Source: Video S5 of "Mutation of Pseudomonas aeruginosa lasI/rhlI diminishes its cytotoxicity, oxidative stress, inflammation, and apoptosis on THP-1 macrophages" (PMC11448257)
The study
The authors delete the quorum-sensing signal synthase genes lasI, or lasI and rhlI, from P. aeruginosa PAO1, put the genes back on a plasmid, and compare the strains' virulence traits, including motility, and their effects on human THP-1 macrophages.

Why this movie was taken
It is one of five, one per strain (PAO1, two mutants, two complemented strains). This one shows ΔlasIΔrhlI-Comp., the double mutant carrying lasI and rhlI on plasmid pRK415, in LB liquid medium. No macrophages are present. Single panel: 60× phase contrast, displayed in green, with automatic 2D tracks from Imaris overlaid. Line colour gives time (bar at lower right, blue early to red late); tracks for the whole recording are already drawn in the first frame. Magenta circles probably mark the bacteria detected in the current frame (not stated). 51 frames, 0.153 s per frame by the methods; printed clock runs 0 to 7.921 s. Scale bar 15 µm.

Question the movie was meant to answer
How do bacteria of this strain move in liquid medium, in speed, distance and shape of path?

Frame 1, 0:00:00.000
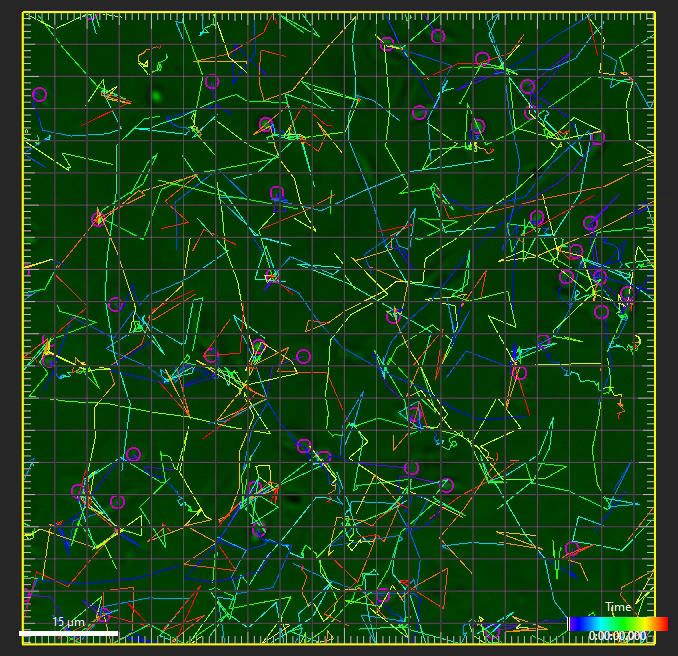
The cells are *Pseudomonas aeruginosa* rods suspended in LB, known from other work to swim with a single polar flagellum whose rotary motor is driven by ion flow across the inner membrane. Reversing the motor swaps pushing for pulling, so runs are typically broken by reversals, pauses and turns. LasI makes 3-oxo-C12-HSL and RhlI makes C4-HSL, signals that accumulate with density and act through LasR and RhlR on many virulence genes. This strain lost both synthases and carries them again on a plasmid, so the test is whether its swimming resembles that of PAO1. This movie alone cannot make that comparison.

Roughly 40 bacteria appear to be detected now, scattered singly with a looser group at one side. Many are faint or blurred, as expected if cells occupy different depths of the liquid.

A single frame shows no movement, but the pre-drawn tracks preview a mixed population: some cells apparently cover tens of micrometres along smooth arcs, while others stay within compact tangles, perhaps stuck to the glass or merely jiggling. Sharp zigzags could be reversals, but at 0.153 s per frame a cell swimming at 40 µm/s advances about 6 µm, so some corners may join different bacteria.

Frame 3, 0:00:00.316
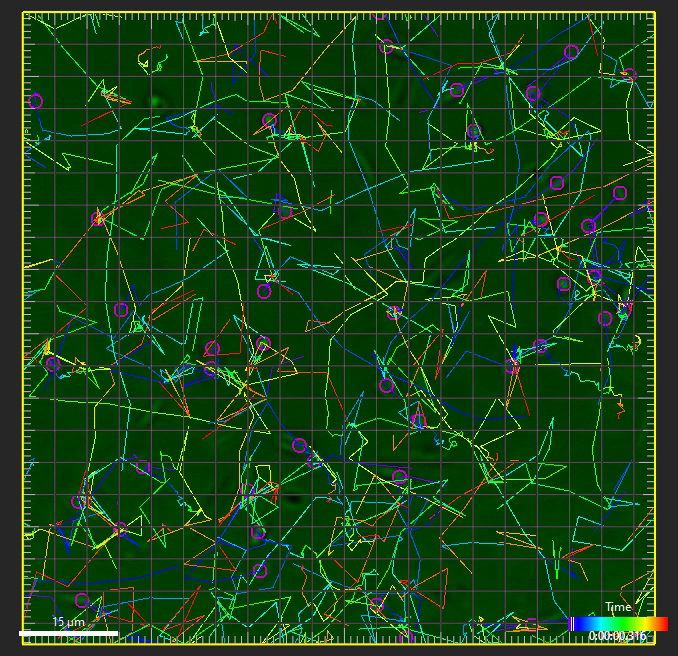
The suspension holds fast swimmers alongside cells that barely travel. The clearest swimmer, in the upper right near the looser group, covers about 9 µm in 0.316 s, bending along a smooth early track. That averages roughly 29 µm/s, about 6 µm in the first step and 3 µm in the second. This fits a flagellum-driven run, with the shorter second step perhaps from slowing, tilting out of the focal plane or centring error; no reversal is visible.

Many other cells shift only about 1 µm or less, and one at the left stays essentially fixed. Brownian jostling of a freely suspended rod would give nearly 1 µm over this time, so such shifts need no working motor. The fixed cell is probably attached to the glass.

Several detections appear or vanish between frames without a near neighbour, probably because cells cross the focal depth. One bright body stays uncircled, so the tracking undercounts, and none of this yet separates the complemented strain from PAO1.

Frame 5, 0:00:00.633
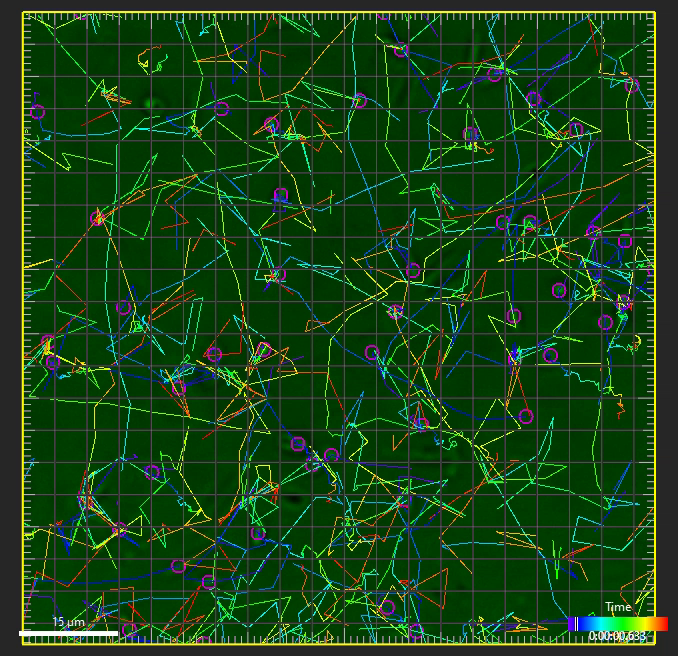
Several bacteria keep their heading over consecutive steps, which is stronger evidence for working flagellar motors than a single large jump. At this size drag stops a cell almost at once when its motor stops, and diffusion has no lasting direction. One cell heads toward two nearly motionless neighbours just below the centre and covers about 11 µm in 0.317 s (roughly 34 µm/s), with a shorter second step. Near the lower edge another follows a gentle arc at about 25 µm/s, and two others hold nearly straight courses at 17-19 µm/s. Swimming speed therefore appears to vary between cells, though climbing or diving would shorten the path seen in 2D.

The fixed cell at the left and one near the centre still move only about half a micrometre or less, supporting attachment. None of these clear swimmers reverses, but 0.3 s is probably shorter than many runs, so reversal frequency remains unknown.

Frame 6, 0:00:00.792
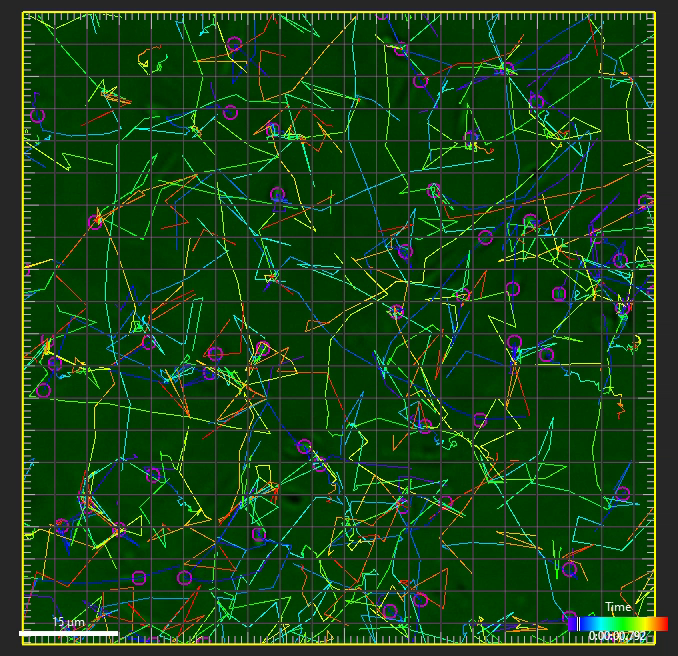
The swimmers are still in sustained runs. One right of centre makes the longest clear step, about 7 µm in 0.16 s (roughly 44 µm/s), and its pre-drawn path continues as a smooth arc, so a false link is less likely. Near glass, counter-rotation of body and flagellum is known to curve swimming paths, which might explain such arcs, although rotational diffusion also bends them. Two cells in the upper right hold gently curved or straight paths at about 23-26 µm/s, so speeds still differ between cells.

The cell approaching its two neighbours below the centre has apparently slowed abruptly, moving only about 1 µm (6 µm/s). Its motor may have paused, perhaps before a reversal, or it may have touched the glass or tilted. One of the three detections there vanished, so mistaken identity is also possible.

Several slow cells again move less than 0.5 µm, consistent with attachment. No clear swimmer visibly reverses.

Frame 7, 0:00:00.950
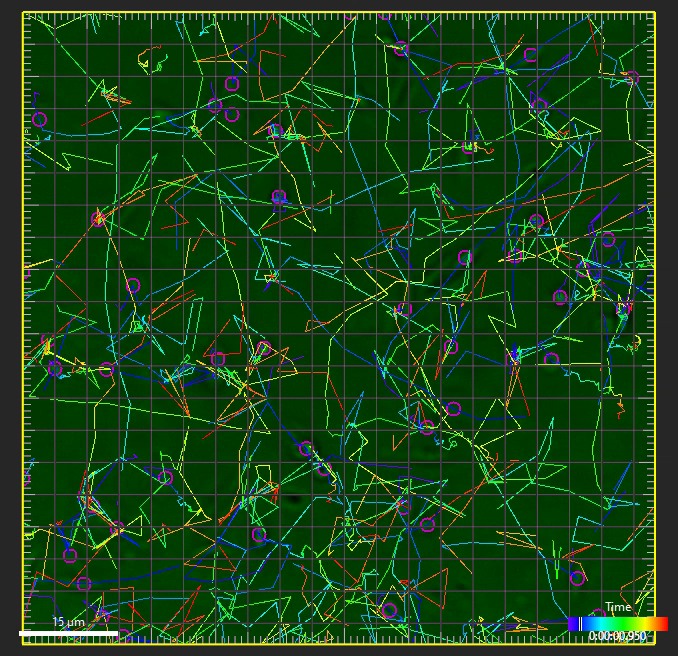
Swimmers keep running, but their progress along a single path varies. The cell right of centre, about 44 µm/s in the last step, stays on its smooth arc but advances only about 4.3 µm (27 µm/s). Its motor may have slowed, or the cell may have tilted out of the focal plane. Two cells above it also hold their courses, at about 27 µm/s on a straight path and perhaps 31 µm/s on the other.

The pair below the centre still creeps only 0.5-1 µm, so the earlier slowdown has not given way to a new run or reversal. Several other slow cells also shift about 0.5-1 µm in roughly the same direction, while a few stay nearly fixed. That pattern hints at weak flow carrying loose cells past attached ones, rather than Brownian motion alone; one interval cannot settle it.

Near the lower edge two detections become one, making speed and identity there uncertain.

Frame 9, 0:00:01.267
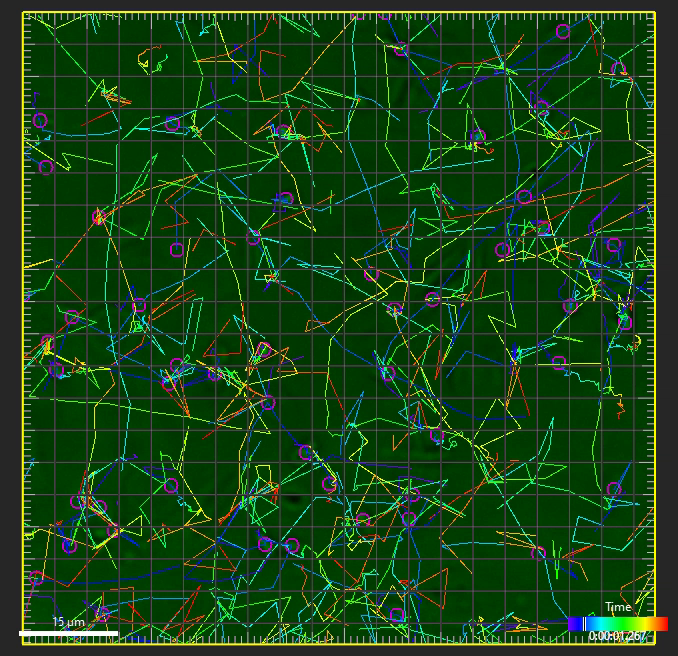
Loose cells are now clearly drifting. About ten slow bacteria across the field move 1-2 µm in the same direction over 0.317 s, mostly advancing in both steps, while several others shift half a micrometre or less. This supports the flow suspected earlier, about 4 µm/s, past attached cells, so some slow movement I attributed to Brownian jostling was probably drift.

Flagellar motors drive other cells against this flow. One near the upper right holds a straight course at a steady 19-20 µm/s, and another right of centre probably does so at about 29 µm/s.

A cell leaves the slow pair below the centre at about 34, then 23 µm/s. It may be the swimmer that vanished there, resuming after a pause of a few tenths of a second, though a different cell could have entered focus.

Near the lower left, two tracks jump 4-6 µm and come back. These could be reversals, but the near-exact return of one suggests a missed slow cell linked briefly to a neighbour.

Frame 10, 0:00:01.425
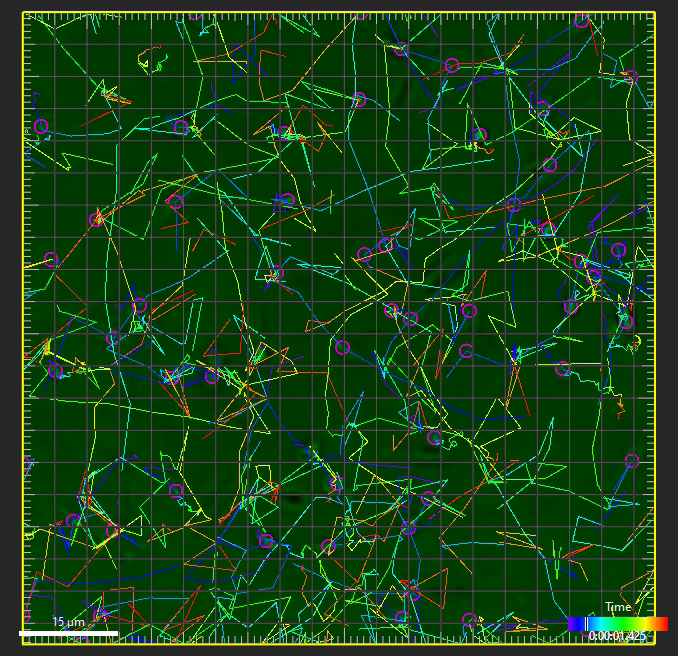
Flagellar propulsion is clearest in two swimmers right of centre, which run in nearly opposite directions about 20 µm apart, something one shared flow could not produce. One follows a smooth arc, advancing about 7 µm in 0.158 s (45 µm/s); the other holds a straight course at about 28 µm/s. The straight swimmer near the upper right still makes about 20 µm/s, so individual speed can stay steady while speeds differ between cells.

Near the centre a track jumps about 8 µm (50 µm/s). This could be the start of a run, but a false link is possible.

About six slow cells move roughly 1 µm together, while five others shift about 0.5 µm on a different diagonal. The drift is therefore less uniform than I suggested, with Brownian motion probably mixed in. Five cells stay fixed, supporting attachment.

The cell that left the pair below the centre has no clear continuation, so its pause and restart remain unconfirmed. No clear swimmer reverses.

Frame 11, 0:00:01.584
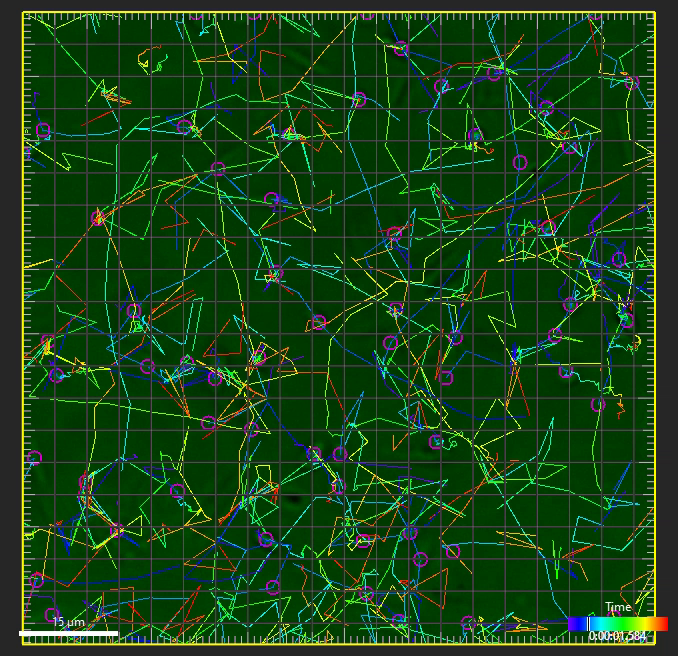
Flagellar runs continue without a clear reversal. The arcing swimmer right of centre covers about 6.4 µm in 0.16 s (41 µm/s), after 45 in the previous step. Its straight-running neighbour holds about 30 µm/s; its body has stayed in line with the path since about 0.63 s, so its motor can apparently sustain one run for at least 0.95 s. The earlier straight swimmer near the upper right has gone, having last been seen at the field edge, and a different cell there now makes about 25.

The 50 µm/s jump near the centre now looks more like real swimming, because its detection lies about 5 µm further along a smooth path (33 µm/s) and the body points along it.

About ten slow cells shift roughly 0.6 µm in broadly one direction (about 4 µm/s), again suggesting weak flow. The arcing and central swimmers progress largely against it, which requires active thrust. At least four other cells stay nearly fixed, probably attached. Two detections in the right-hand group disappear, perhaps by leaving focus.

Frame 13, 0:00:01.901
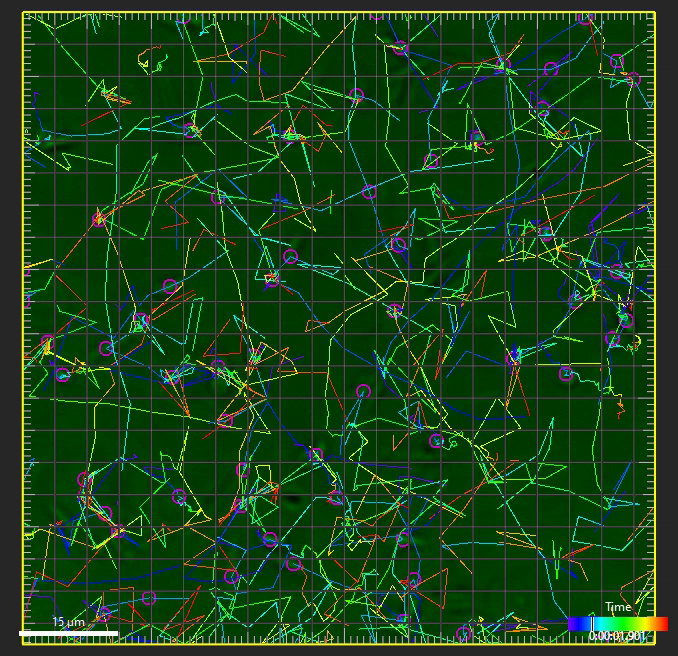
The strongest run so far is sustained against the drift. A cell in the upper right, probably the arcing swimmer, covers about 7.5 µm and then 7.2 µm on a nearly straight path (roughly 47 and 46 µm/s). Two similar steps make a false link unlikely and imply steady motor rotation. Other cells also hold their headings: one near the lower edge makes about 37-38 µm/s in both steps, while one crossing the upper right makes about 22, then 32 µm/s. Cells in the same medium thus keep running at different apparent speeds in different directions.

The swimmer that left the region below the centre advances at about 28, then 38 µm/s, and now overlaps the straight swimmer from right of centre, which comes the other way at 24-31 µm/s. Their two bodies lie side by side under one detection. The pre-drawn path turns sharply back here, but with two cells at one spot that turn could be an exchange of identity instead of a reversal.

Several slow cells shift 1-2 µm in a shared direction, while about ten barely move, again suggesting drift past attached cells. The central swimmer curves smoothly to a new heading, its body turning with the path.

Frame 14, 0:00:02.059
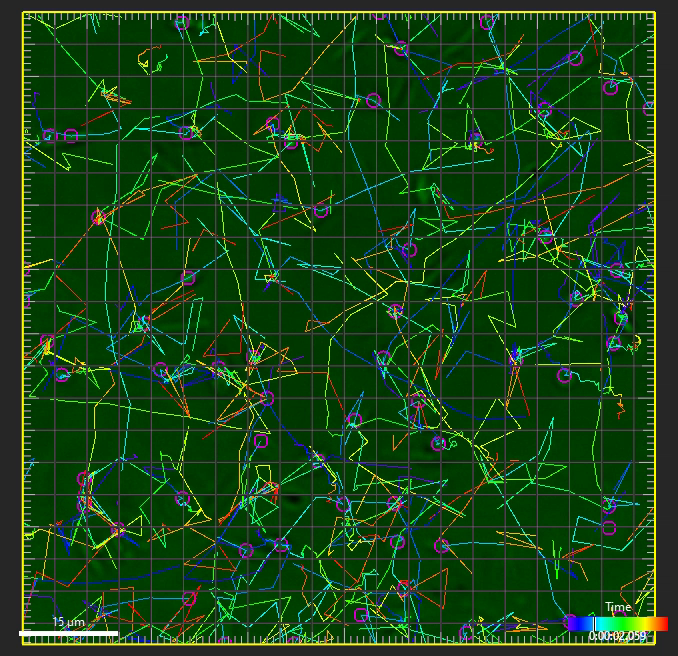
Two swimmers whose flagella drive them in opposite directions have passed each other just below the centre, and neither has reversed. The cell from below carries on up its own line for about 6 µm (37 µm/s), while the straight swimmer from right of centre continues down past it at about 28 µm/s. Both bodies are now visible apart. The track joins one cell's approach to the other's departure, so it doubles back at about 28 µm/s although each motor apparently kept its direction. A cell's thrust and body axis therefore say more here than the automatic line does.

Other motors keep driving runs. The central swimmer, now above the centre after a wide smooth turn, makes about 8 µm (50 µm/s) with its body along the path, so a cell can change heading without stopping. One near the lower edge makes about 38 µm/s and one in the upper right about 25.

A few slow cells shift 1-2 µm in broadly the same direction, but others barely move or shift differently, so drift remains uneven among probably attached cells.

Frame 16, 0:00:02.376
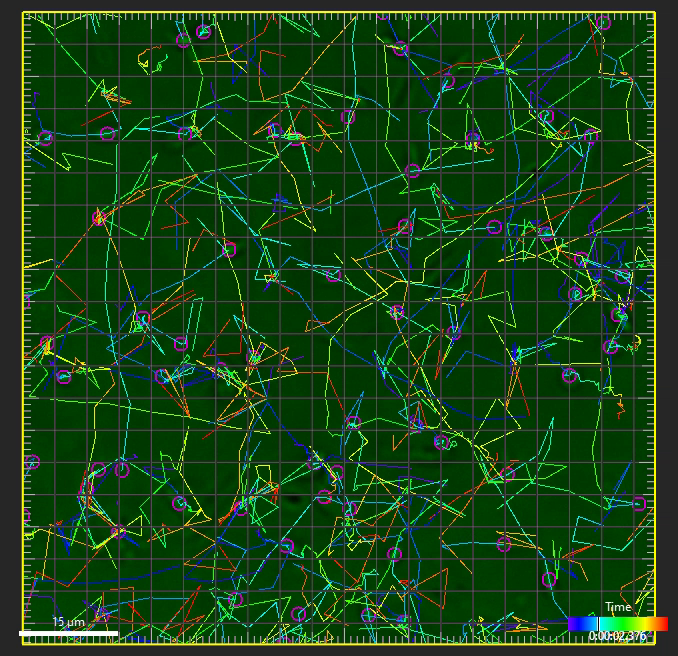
Flagellar motors sustain runs here at quite different but individually steady speeds. The cell above the centre, at about 50 µm/s in the last step, continues at roughly 47 and 48 along a smooth path, so it has covered about 23 µm in 0.48 s without visible slowing. Another swimmer, left of centre, holds about 23-25 µm/s, and one in the lower right makes 28, then 31. Such persistence suggests real differences in motor output or swimming angle more than tracking noise.

The straight swimmer that crossed below the centre keeps its heading for two more steps of about 27 and 28 µm/s, with its body still aligned to the path. Its motor has apparently held one direction since about 0.63 s, roughly 1.7 s. A detection returning to within about 0.6 µm of an earlier point there is a faint, nearly still cell, not this swimmer turning back.

Most slow cells now shift about 1 µm or less in mixed directions. Shared flow therefore looks weaker or more intermittent than I suggested, with Brownian motion and attachment contributing.

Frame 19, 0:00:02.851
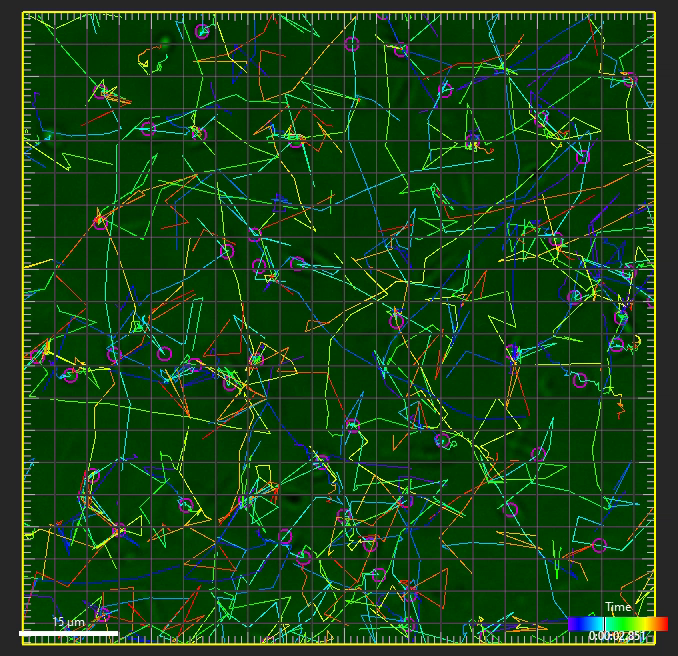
Flagellar runs persist, and two are now long. The fast cell above the centre slows to about 33 µm/s, recovers to 44, then is no longer detected. Its motor output may have varied, or the cell may have tilted before leaving focus. Since about 1.3 s it had swept a wide arc of roughly 60 µm in 1.4 s without reversing. In the lower right, probably the same swimmer as before bends gently while making about 21, 28 and 28 µm/s. On the left, another moves at about 50 µm/s; its body, aligned with the path, is visible even where the detection is missing, so this is one swimmer.

Below the centre, the straight swimmer passes the slow cells and continues at about 32, 26 and 22 µm/s. The tracker hands it a slow cell's line, which mimics a restart, but that slow cell stays behind. The swimmer has gone about 60 µm in 2.2 s on one gently bending course, so one motor direction can apparently last that long.

Several cells move only 0.5 µm or less over 0.475 s, consistent with attachment, while others drift 1-3 µm. No swimmer clearly reverses.

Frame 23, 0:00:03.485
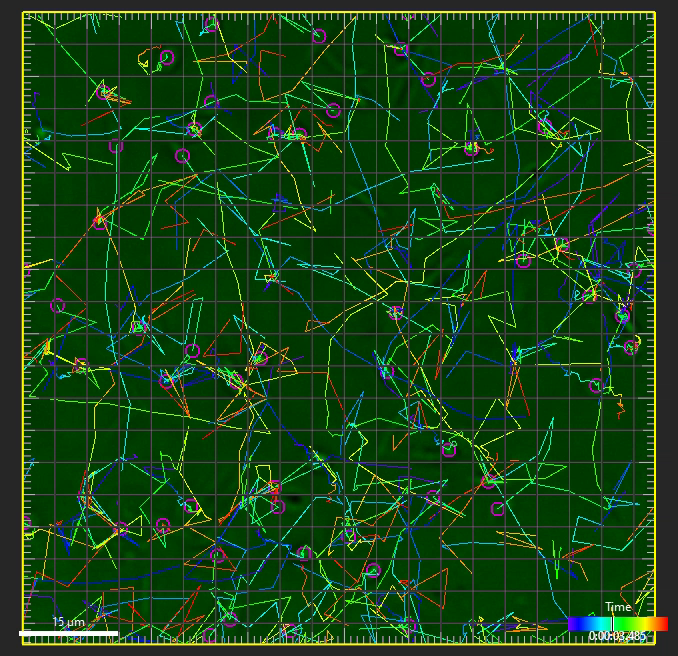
Flagellar motors give the fastest long run so far. The fast swimmer on the left stays on a smooth, nearly straight path for about 32 µm in 0.634 s (roughly 50 µm/s), its body aligned throughout. Steps vary from about 41 to 66 µm/s, but counting from 2.53 s it has covered about 48 µm in 0.95 s, which implies sustained thrust.

In the lower right a track goes out about 6 µm and then heads almost straight back, but two different swimmers make it. One cell shoots across on a straight line at about 65 µm/s and continues beyond the apparent turning point. The other, already there, curves smoothly away for about 17 µm at 30-40 µm/s, its body turning with its path. Neither visibly reverses, so the automatic line overstates how often motors switch.

Near the left-hand slow cells, another track goes out and returns, but a false link is plausible there. Some slow cells drift 1-3 µm while others stay fixed, consistent with attachment.

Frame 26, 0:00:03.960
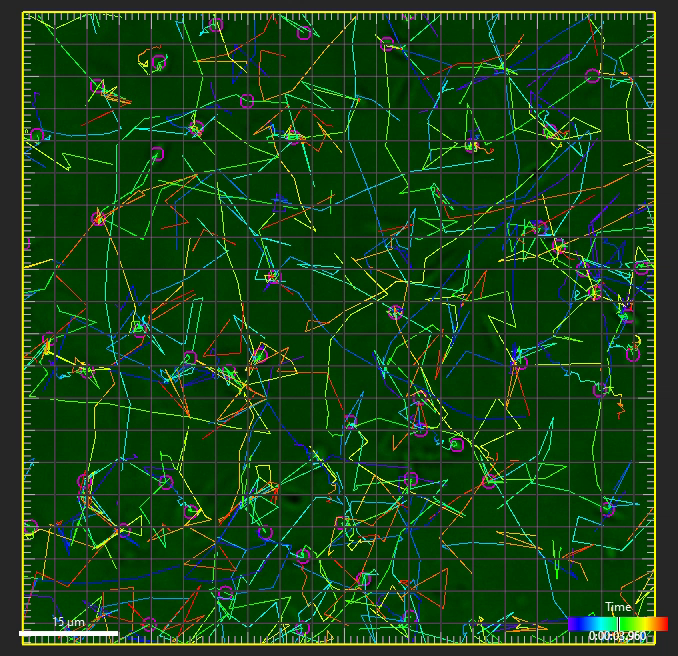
Flagellar thrust carries several cells on steady, gently bending runs. In the lower right a swimmer makes about 41, 37 and 41 µm/s, covering nearly 19 µm in 0.475 s. Its body already pointed along this course as it passed a slow cell at the start, and its heading then bends by only about 25°. The drawn track adds a sharp corner by borrowing its first step from another swimmer, which in fact curves on the other way. The fast swimmer on the left also keeps straight on for another 8 µm (about 53 µm/s) before it is lost.

At the upper left another swimmer drops from about 36 to 11 µm/s just where its pre-drawn track folds back. Its body stays sharp and keeps its orientation, so tilting is less likely than a motor pause, making it a good reversal candidate. Nearby a cell holds its heading at only 10-15 µm/s.

Slow cells near the top move 1-2 µm one way, while some at the right edge move under 1.5 µm the opposite way. One shared flow therefore cannot explain all slow movement. Several cells stay fixed within about 0.5 µm, consistent with attachment.

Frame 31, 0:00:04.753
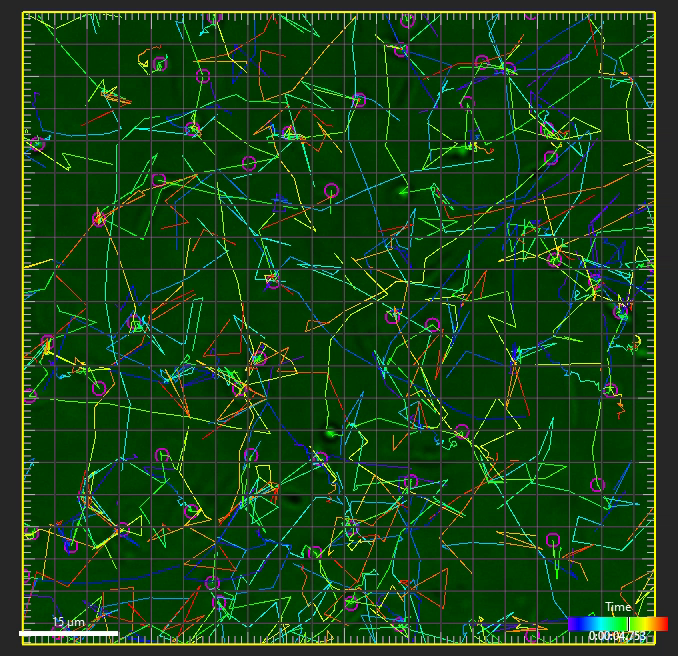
A flagellar motor has now probably reversed one cell. The upper-left swimmer, after its slow step, moves back about 5 µm at roughly 30 µm/s with its body still on the same axis, and no second cell lies at the turning point. That is what a polar flagellum should produce when it switches between pushing and pulling. Another swimmer then crosses and its later path is lost.

Right of centre the track also doubles back, but two cells are involved: one rises smoothly for about 18 µm at 31-42 µm/s in an arc, while another fades out of focus. That is not a reversal.

Just below the centre a cell moves under 1 µm over the last 0.3 s, but it is not simply resting. Its blurred ring contracts to a small disc and then a bright round spot, as expected of a rod seen nearly end-on that rises or sinks into focus. A second cell above and right of centre does the same, while neighbouring cells keep their focus. Both probably swim along the viewing axis, which a 2D track cannot show.

One slow cell below and right of centre wanders left, then right, more like Brownian motion or loose attachment than flow.

